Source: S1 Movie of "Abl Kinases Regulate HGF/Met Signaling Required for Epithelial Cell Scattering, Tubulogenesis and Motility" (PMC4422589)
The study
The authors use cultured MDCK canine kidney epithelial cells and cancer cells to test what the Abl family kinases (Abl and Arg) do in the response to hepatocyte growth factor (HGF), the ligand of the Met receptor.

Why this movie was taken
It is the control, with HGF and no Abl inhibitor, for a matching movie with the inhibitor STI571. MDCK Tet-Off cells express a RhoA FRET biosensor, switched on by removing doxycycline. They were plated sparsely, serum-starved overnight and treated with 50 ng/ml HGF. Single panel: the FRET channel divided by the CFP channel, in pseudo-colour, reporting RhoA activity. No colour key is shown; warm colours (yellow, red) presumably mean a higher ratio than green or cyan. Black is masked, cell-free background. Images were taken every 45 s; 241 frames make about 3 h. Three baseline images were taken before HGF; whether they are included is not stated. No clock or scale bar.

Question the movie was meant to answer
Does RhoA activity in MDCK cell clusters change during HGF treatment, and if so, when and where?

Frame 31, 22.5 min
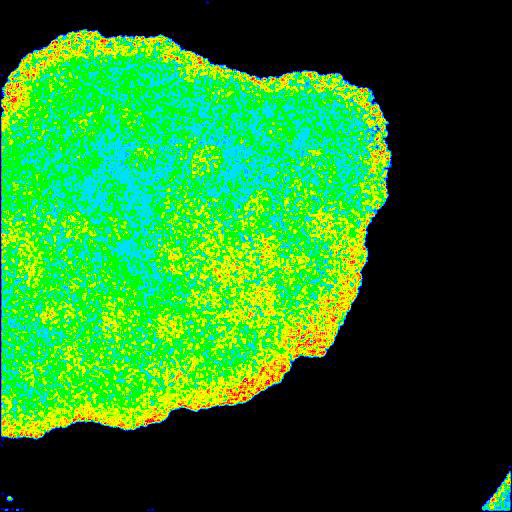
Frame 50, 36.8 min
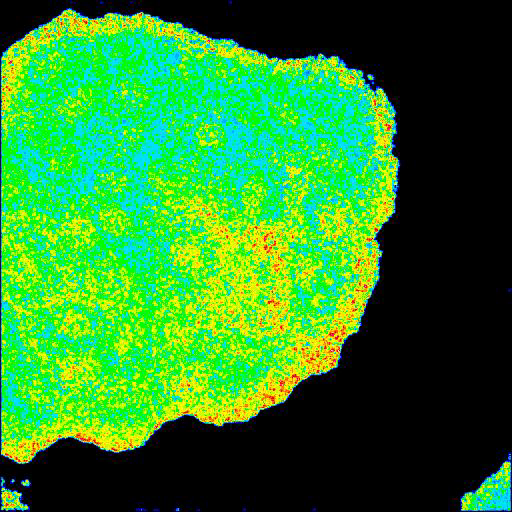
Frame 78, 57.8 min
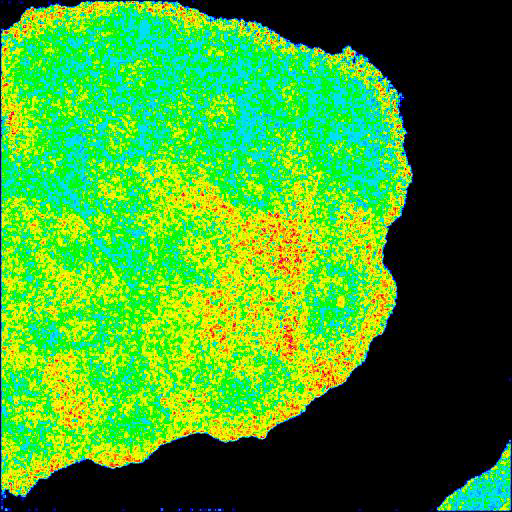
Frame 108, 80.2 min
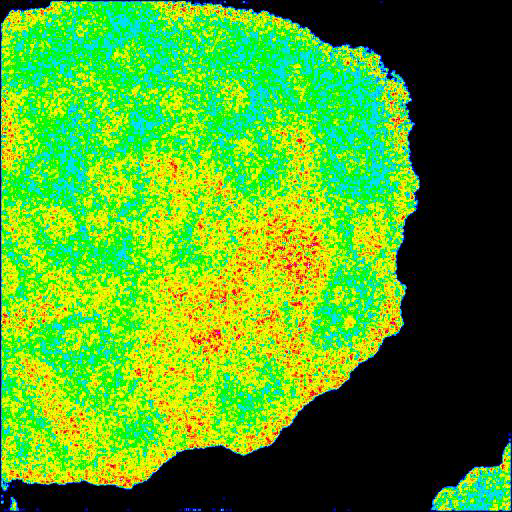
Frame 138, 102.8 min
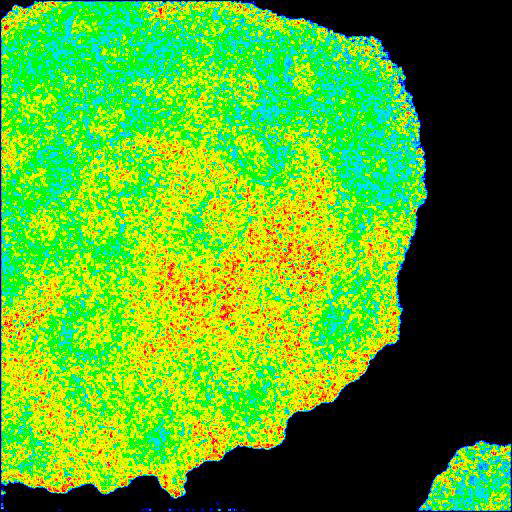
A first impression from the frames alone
A compact, smooth high-ratio spot persists for almost an hour inside the leading cell, then is lost. Seen: at 45.8-51 min the leading cell holds one or two small high-ratio spots, much smaller than the rounded patches read as nuclei. From about 57 min one spot dominates. It looks larger by 72-92 min, lies on the edge-facing side of the cell body, and cannot be picked out after about 103 min. Its texture is smoother than its surroundings, which suggests a bright object with many photons. Earlier notes do not mention it. Known: HGF/Met signalling can drive macropinocytosis and Met endocytosis. Inference: it could be a growing endosome or macropinosome carrying active RhoA, a biosensor aggregate or lysosome, a nucleolus-like structure, or debris lying on the cell. The low-RhoA state of the same cell also weakens after the spot is lost, but one case cannot link the two.

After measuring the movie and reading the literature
Two small bright-ratio bodies in one cell
In one edge cell of the HGF control movie, two small spots that read as high RhoA ride along beside the nucleus; one fades early, the other enlarges over about 70 minutes and then vanishes within about two frames, but without the raw channels nobody can tell whether they report RhoA or are vesicles, sensor clumps or debris.

First the limit: this is 2 spots in 1 cell of 1 movie, and the tests that would identify them (raw CFP, FRET and YFP images, a non-responsive sensor, a fluid marker) cannot be run from the published files.

One cell at the lower right edge of the HGF-treated cluster contains two small round bodies that read warm in the RhoA ratio. They lie in the cool cytoplasm around the probable nucleus, away from the warm cell edge. The larger can be followed in consecutive frames 40-136, about 29 to 101 minutes, as it rides outward with the cell. A blind detector found the same track as the longest in the movie.

It reads about 1.4 times higher than surrounding cytoplasm. Its half-width grows from 3.8 to about 6 pixels (trend in single frames). Then it drops from level 8.7 in frame 135 to background in 138, with no global change. The second body, about 20 pixels away, was comparable up to frame 64, then faded over the next ten minutes while the first rose. They did not visibly meet; fusion is possible but not shown.

Both are smoother than equally warm areas: pixel spread 0.77 against 1.30, and 0.78 against 1.24. This suggests a bright object. Against that, noise relative to the adjacent cytoplasm is only modestly lower in the main spot (0.84) and not clearly lower in the second (0.91). Also, YFP-bright puncta in GNF2-treated cells have no matching warm spots in S4 Movie, so brightness alone need not raise the ratio.

My best guess is a cytoplasmic body, such as a large endosome, autofluorescent body or sensor clump, whose ratio is not a RhoA reading. A RhoA-active macropinosome, a fluid vacuole and debris all remain possible. A nucleolus is unlikely because the nuclear patch is separate. The link with the cell's fading low-RhoA state fails: that zone warms before the loss, along with the field.

S2, S3 and S4 show nothing similar (0 of 3), although simulated spots of this contrast, static or moving, were recovered in each; spots weaker than about 1.28x could be missed. The paper does not mention it, and Fig 5A shows only 0 and 3 h. The nearest published result that I opened is a brief RhoA burst on closed macropinosomes in fibroblasts; a RhoA sensor in endothelial cells was mainly cytosolic. What is left as new is one long-lived, unidentified object. The original three-channel images, which were recorded, would settle brightness and saturation.

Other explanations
(1) Endosome or macropinosome with truly active RhoA, about 12%. For: round, enlarging, HGF-treated; a RhoA burst on closed macropinosomes in fibroblasts. Against: lasts about 70 min, filled rather than ring-shaped at this resolution, no marker, 0 repeats in the other HGF-only movie S3.
(2) Debris on the cell, about 15%. For: abrupt loss, only one cell. Against: two objects move with the cell near its nucleus, and one grows.
(3) Fluid vacuole excluding sensor, about 12%. For: growth and sudden loss; dim areas read warm in this movie. Against: dim areas should be noisier; these are smoother than equally warm areas and no noisier than the ring.
(4) Nucleolus or nuclear body, under 2%: the probable nucleus is a separate patch about 25 px away.
(5) Compression, clipping or chance speckle, under 3%: 97-frame track, no clipping. Raw-channel saturation cannot be tested.
(6) Leaving the focal plane could explain the loss only; nothing global changes at frame 137. The remainder is unassigned.

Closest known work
PMC3818223 (passages opened), the nearest: fibroblasts with RhoA and RhoC biosensors; a burst of RhoA activity appears on the vesicle after macropinosome closure. Same: raised RhoA FRET ratio at a vesicle. Left as new, if ours is a vesicle at all: MDCK cell in HGF and about 70 min persistence with growth, in one cell.
PMC4857094 (passages opened): in endothelial cells the RhoB sensor is on vesicles, RhoA and RhoC sensors mainly cytosolic; argues against a RhoA sensor normally on endosomes.
PMC4542544 (abstract only): CFP/YFP recombination in retroviral FRET biosensors; should affect whole cells, not a spot.
PMC12676226 (abstract only): a FRET sensor responding to crowding and condensates.
PMC8325962 and PMC4689489 (abstracts only): growth-factor macropinocytosis and macropinosome maturation, no RhoA ratio in the abstracts.

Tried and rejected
Chance speckle (97-frame track). Display clipping (levels 6-10 of 15). Global refocus at loss (mean and noise steady). Nucleolus (separate nuclear patch). Visible merging of the two spots: not seen; they stay about 17-20 px apart as one fades. Loss causing the weaker low-RhoA zone: the zone warms first. Repeats in S2-S4: none. Strong claim of a bright object: weakened by a check. A check returned nothing and was rerun as 19-20. A check used fixed approximate positions for moving spots, so a check (tracked) replaces its main-movie smoothness values.

